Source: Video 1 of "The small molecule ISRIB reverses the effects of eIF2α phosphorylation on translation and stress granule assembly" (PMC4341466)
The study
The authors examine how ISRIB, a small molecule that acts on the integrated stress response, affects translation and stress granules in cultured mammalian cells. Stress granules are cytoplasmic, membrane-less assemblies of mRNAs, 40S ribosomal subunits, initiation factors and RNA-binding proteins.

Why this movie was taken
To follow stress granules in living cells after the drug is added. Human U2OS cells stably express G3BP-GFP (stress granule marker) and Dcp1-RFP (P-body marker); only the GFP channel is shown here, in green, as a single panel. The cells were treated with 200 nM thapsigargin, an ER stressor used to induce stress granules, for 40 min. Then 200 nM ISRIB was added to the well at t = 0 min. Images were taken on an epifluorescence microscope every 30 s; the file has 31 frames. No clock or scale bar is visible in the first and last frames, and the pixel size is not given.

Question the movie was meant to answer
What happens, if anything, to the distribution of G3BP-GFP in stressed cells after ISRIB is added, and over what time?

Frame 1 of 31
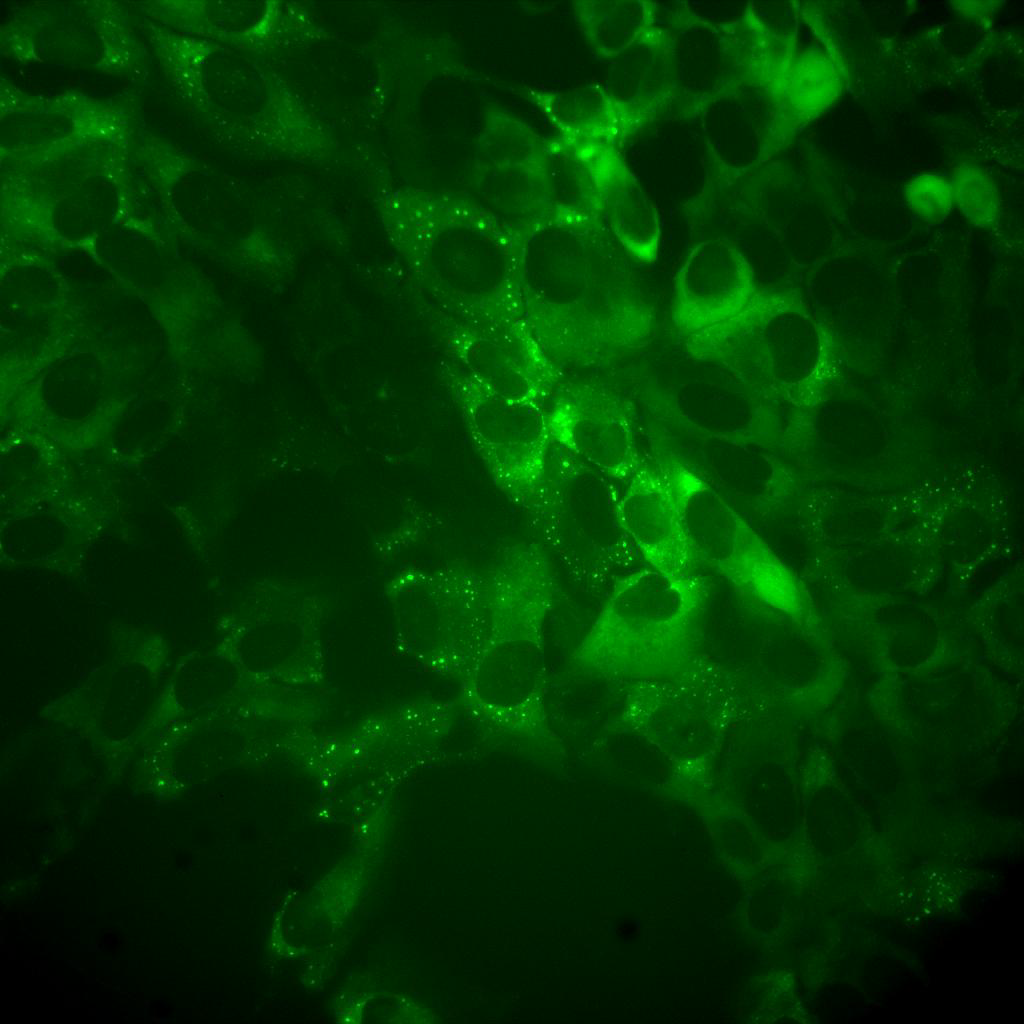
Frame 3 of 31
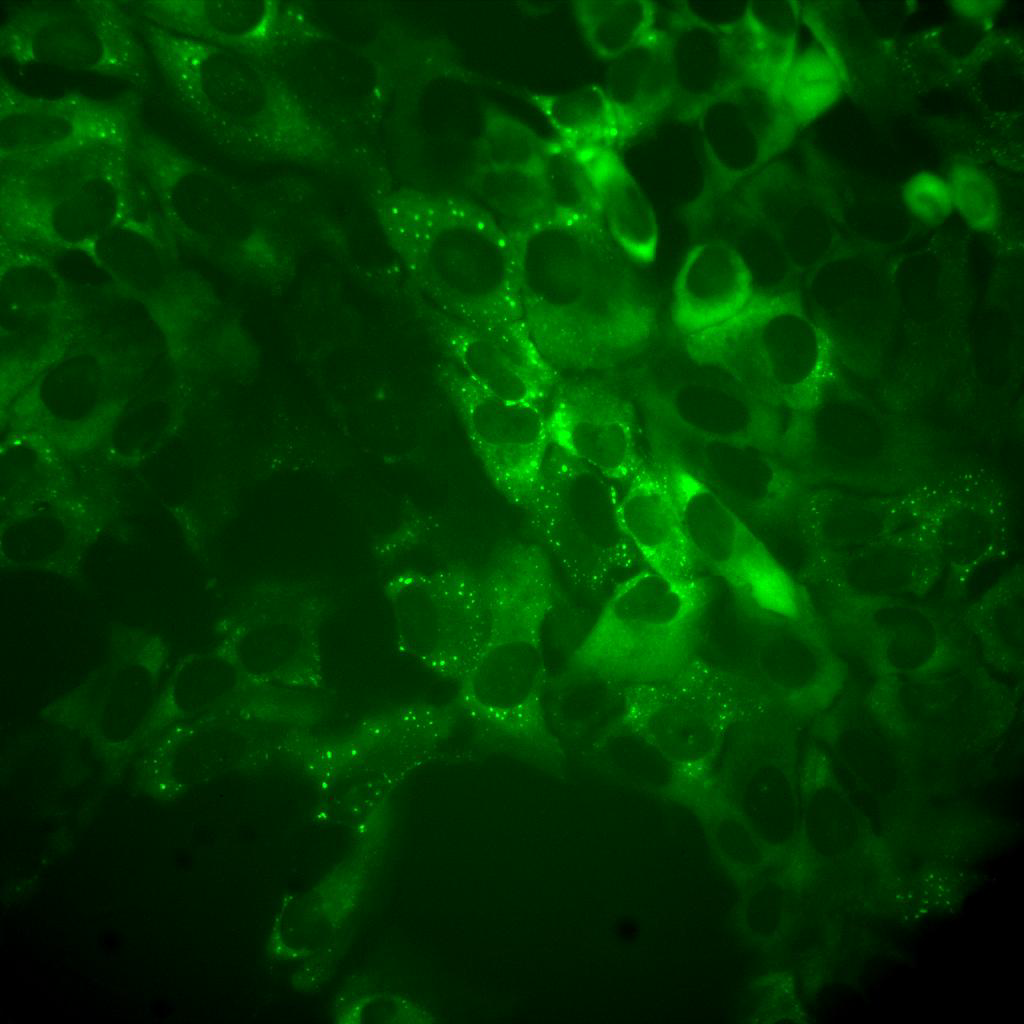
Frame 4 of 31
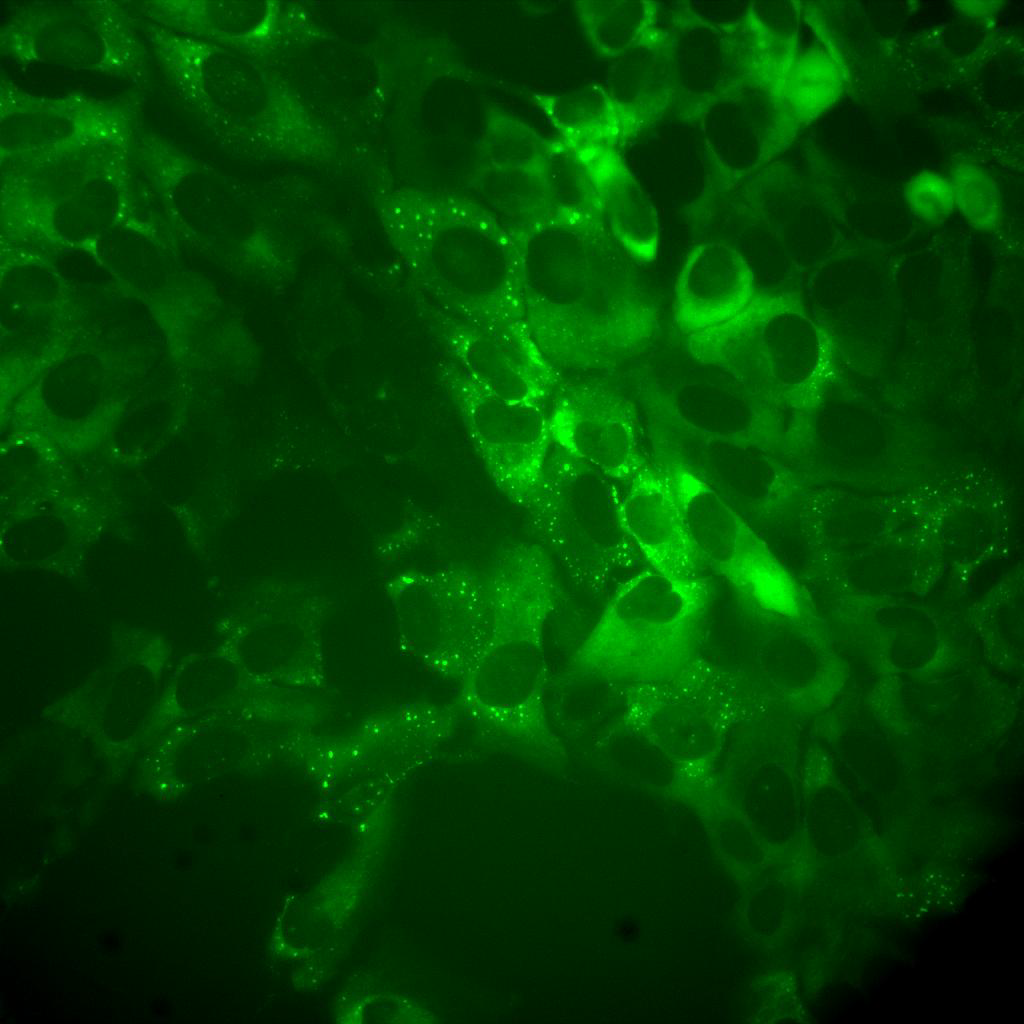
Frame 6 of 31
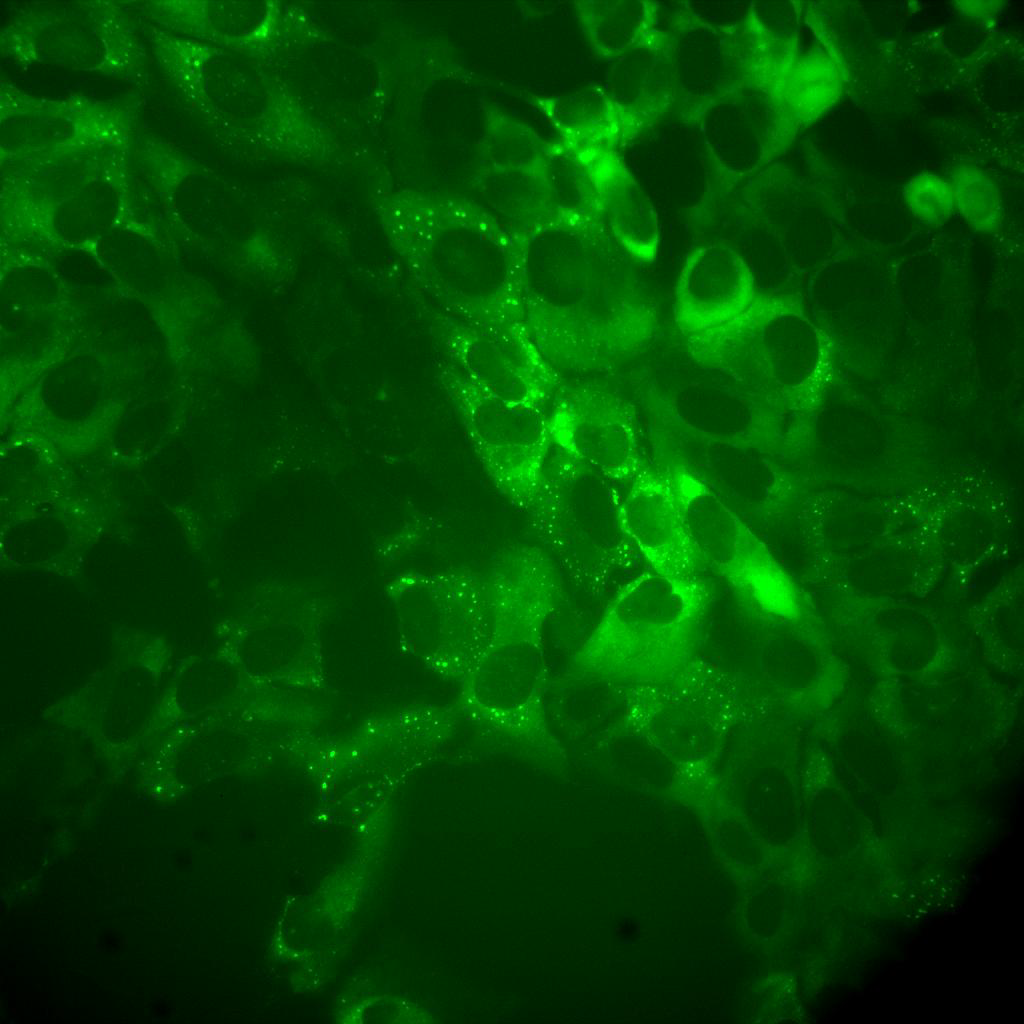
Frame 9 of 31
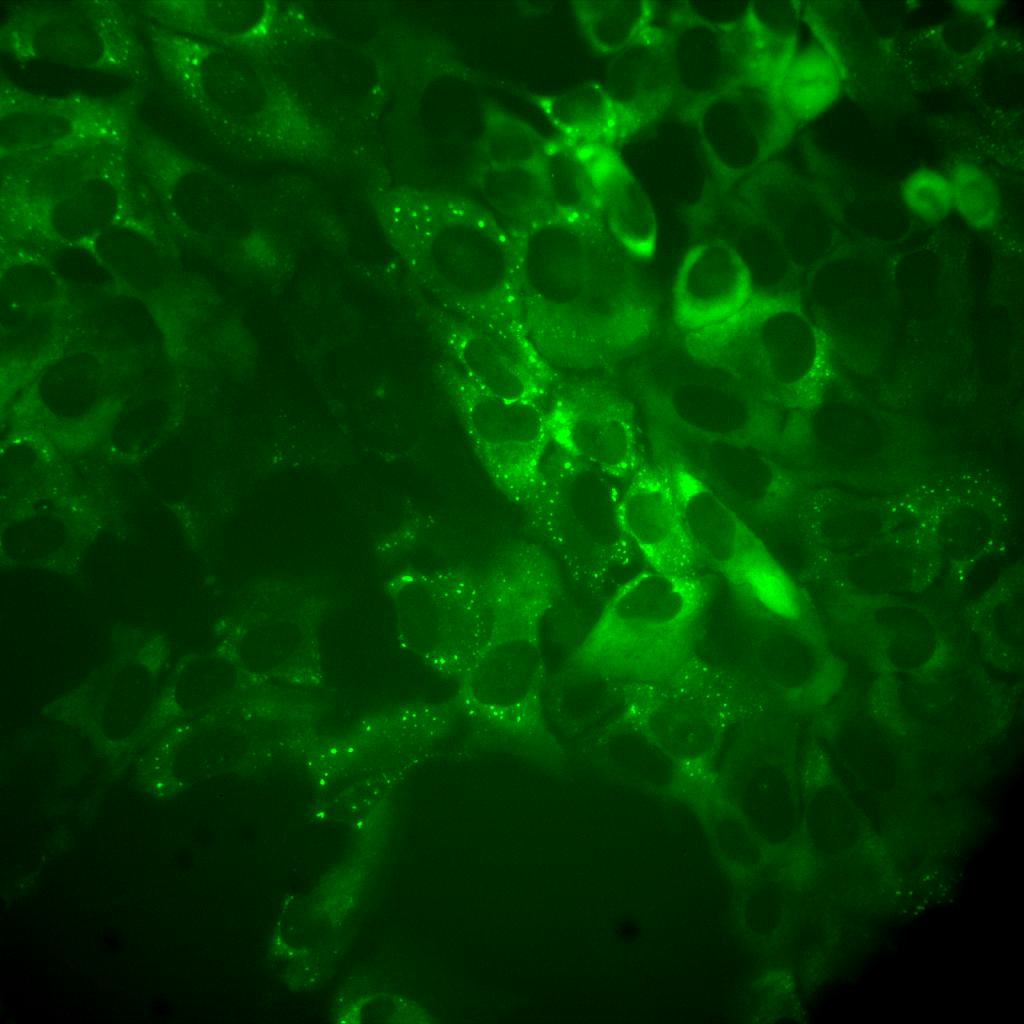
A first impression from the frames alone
Stress granules hold for about 5 min after ISRIB, then lose half their contrast within about 4 min, as if a threshold is crossed. The frames show little G3BP loss until about 5.5 min, steep fading to about half contrast by 9 min, then a slow tail. Many separate cells enter the fading phase within about 2 min of each other. G3BP1 is known to exchange within seconds to tens of seconds in other stressed cells, so its own mobility should not set this delay. A gradual return of mRNAs to ribosomes could leave granules intact until the RNA-G3BP network falls below the level needed to stay condensed, and then collapse them together. That is inference. A simple delay in drug entry, mixing or ternary complex rebuilding would give a similar curve.

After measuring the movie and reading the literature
Drug-treated stress granules wait five minutes, then fade
In one movie, most stress granules that dissolve stay almost unchanged for about five to six minutes after the drug ISRIB is added and then fade, but in the paper's own confocal series with the same dose they fade from the first minutes, so the wait may belong to this recording (drug arrival or temperature, neither tested) rather than to the granules.

Stress granules hold messenger RNAs that have fallen off ribosomes, gathered by G3BP. ISRIB lets initiation restart under stress, RNAs return to ribosomes, and granules disappear. Does that begin at once or after a hold?

What cannot be answered comes first. The cause of any hold needs a Tg-only movie, premixed or perfused drug, known temperature and a translation readout; none exists here. This is one movie.

The hold itself is seen. Without any tracking, the field has 296 bright peaks at 0 min, 327 at 5 min, 180 at 8 min and 99 at 15 min. Among 155 of 307 tracked granules that clearly dissolve, 123 keep at least 80% of their early contrast to about 5 min, and fitted onset falls at 4 min or later in 141 and between 5 and 7 min in 101. Half contrast comes at about 8.5 min. Sixteen of 20 granule clusters have onsets within 5-7 min, with no strong spatial wave. P-bodies in the same field do not fade.

Some results limit this. 32 of 155 have already lost over 20% by 5 min. P-bodies sharpen early, so focus may hide a slow 17-20% loss in the flat phase; with that correction 27 of 155 granules fit best to a decline from time zero.

The threshold interpretation is untested. A delayed start with a plain exponential fits the raw median as well as a sigmoid, although the sigmoid wins for the focus-corrected median, and brighter granules fade slightly later; both lean mildly its way. Against it, Figure 3E, same cells and dose on a confocal microscope, shows many granules gone by 1.5-2 min and most by 4-5 min. Methods mention a heated chamber for the confocal only, and no mixing. Slower drug arrival, a cooler sample, or both is the simplest account; that is inference. G3BP exchange, 18.5-35 s in arsenite granules, is too fast to set the delay.

The paper reports the dissolution but plots no time course in the figures opened (Figures 2 and 3 and both supplements of Figure 3). Its statement that granules were gone after 5 min cites Video 1 as well as Figure 3E; Video 1 does not support it. Wheeler and colleagues already describe disassembly in a narrow window as RNA is titrated into translation. What is new is only the measured hold and that mismatch, useful to anyone quoting ISRIB kinetics from this video.

Decisive test: perfused ISRIB at 37 C and room temperature, a dye to time arrival, and translation imaged with G3BP.

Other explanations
1. Threshold loss of the RNA-G3BP network, about 18%. 
For: plateau-type best fit in 146 of 155 dissolving granules raw and 128 of 155 focus-corrected; brighter granules later; sigmoid best for the focus-corrected median; mRNA reloading dissolves granules (PMC4117795). 
Against: no plateau in Fig. 3E; exponential tail; possible 17-20% loss during the plateau. Any delayed input gives the same curve; the needed RNA or translation readout does not exist here.
2. Intrinsic time to rebuild ternary complex and initiation at normal temperature, about 15%. 
For: eIF2B-driven GDP release has a half-time of 3.2 min in vitro, threefold faster with ISRIB (PMC4426669). 
Against: Fig. 3E fades within 1-2 min. The 35S pulse (Fig. 3D; its gel) has one time point, so it cannot time restart.
3. G3BP turnover, under 3%: FRAP half-time 18.5-35 s in arsenite granules (PMC5014549).
4. Focus, bleaching or scaling as the cause of fading, under 3%: P-bodies sharpen, peak and integrated measures agree. Focus may flatten the plateau.
5. Spontaneous loss without ISRIB, under 2%: no vehicle movie, but Tg for 1 hr still shows granules in most cells (Fig. 2A-B), and inactive ISRIB leaves them (co-treatment).

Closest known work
- PMC4341466 (opened, source): same drug, cells and dissolution; no lag measured; Fig. 3E lacks the plateau.
- PMC5014549, Wheeler 2016 (opened): nearest idea. Live GFP-G3BP1 granules after arsenite washout 'disassemble within a narrow time window', with RNA 'titrated out of stress granule into translation leading to structural instability' proposed. Differs: arsenite, no ISRIB, filming starts 56 min into recovery.
- PMC10824102 (opened): G3BP inhibitors nearly instantly shrink arsenite granules; different trigger.
- PMC4117795 (opened): free-mRNA excess drives granules; cycloheximide dissolves them.
- PMC4426669 (opened): ISRIB activates eIF2B.
- PMC7673037 (abstract only): dissolution by 15 min after hypoxia.
What is left as new: only the measured 5-6 min hold in this one video and its mismatch with the 5 min statement and Fig. 3E.

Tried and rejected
- Raw brightness: display varies by frame; affine normalisation used.
- Focus drift as cause of the fade: rejected by P-bodies; it may flatten the plateau.
- Saturation or peak-only artefact: rejected.
- Drug wave across the field: no strong gradient.
- Local background setting the delay: p=0.20.
- Selection artefact: untracked peak counts and five detection frames all show the lag.
- Separating delayed exponential from sigmoid: not possible raw (63 vs 53 granules); focus correction favours the sigmoid for the median but not clearly per granule (49 vs 51).
- Digitising Fig. 3E: file not in the sandbox; by eye only.

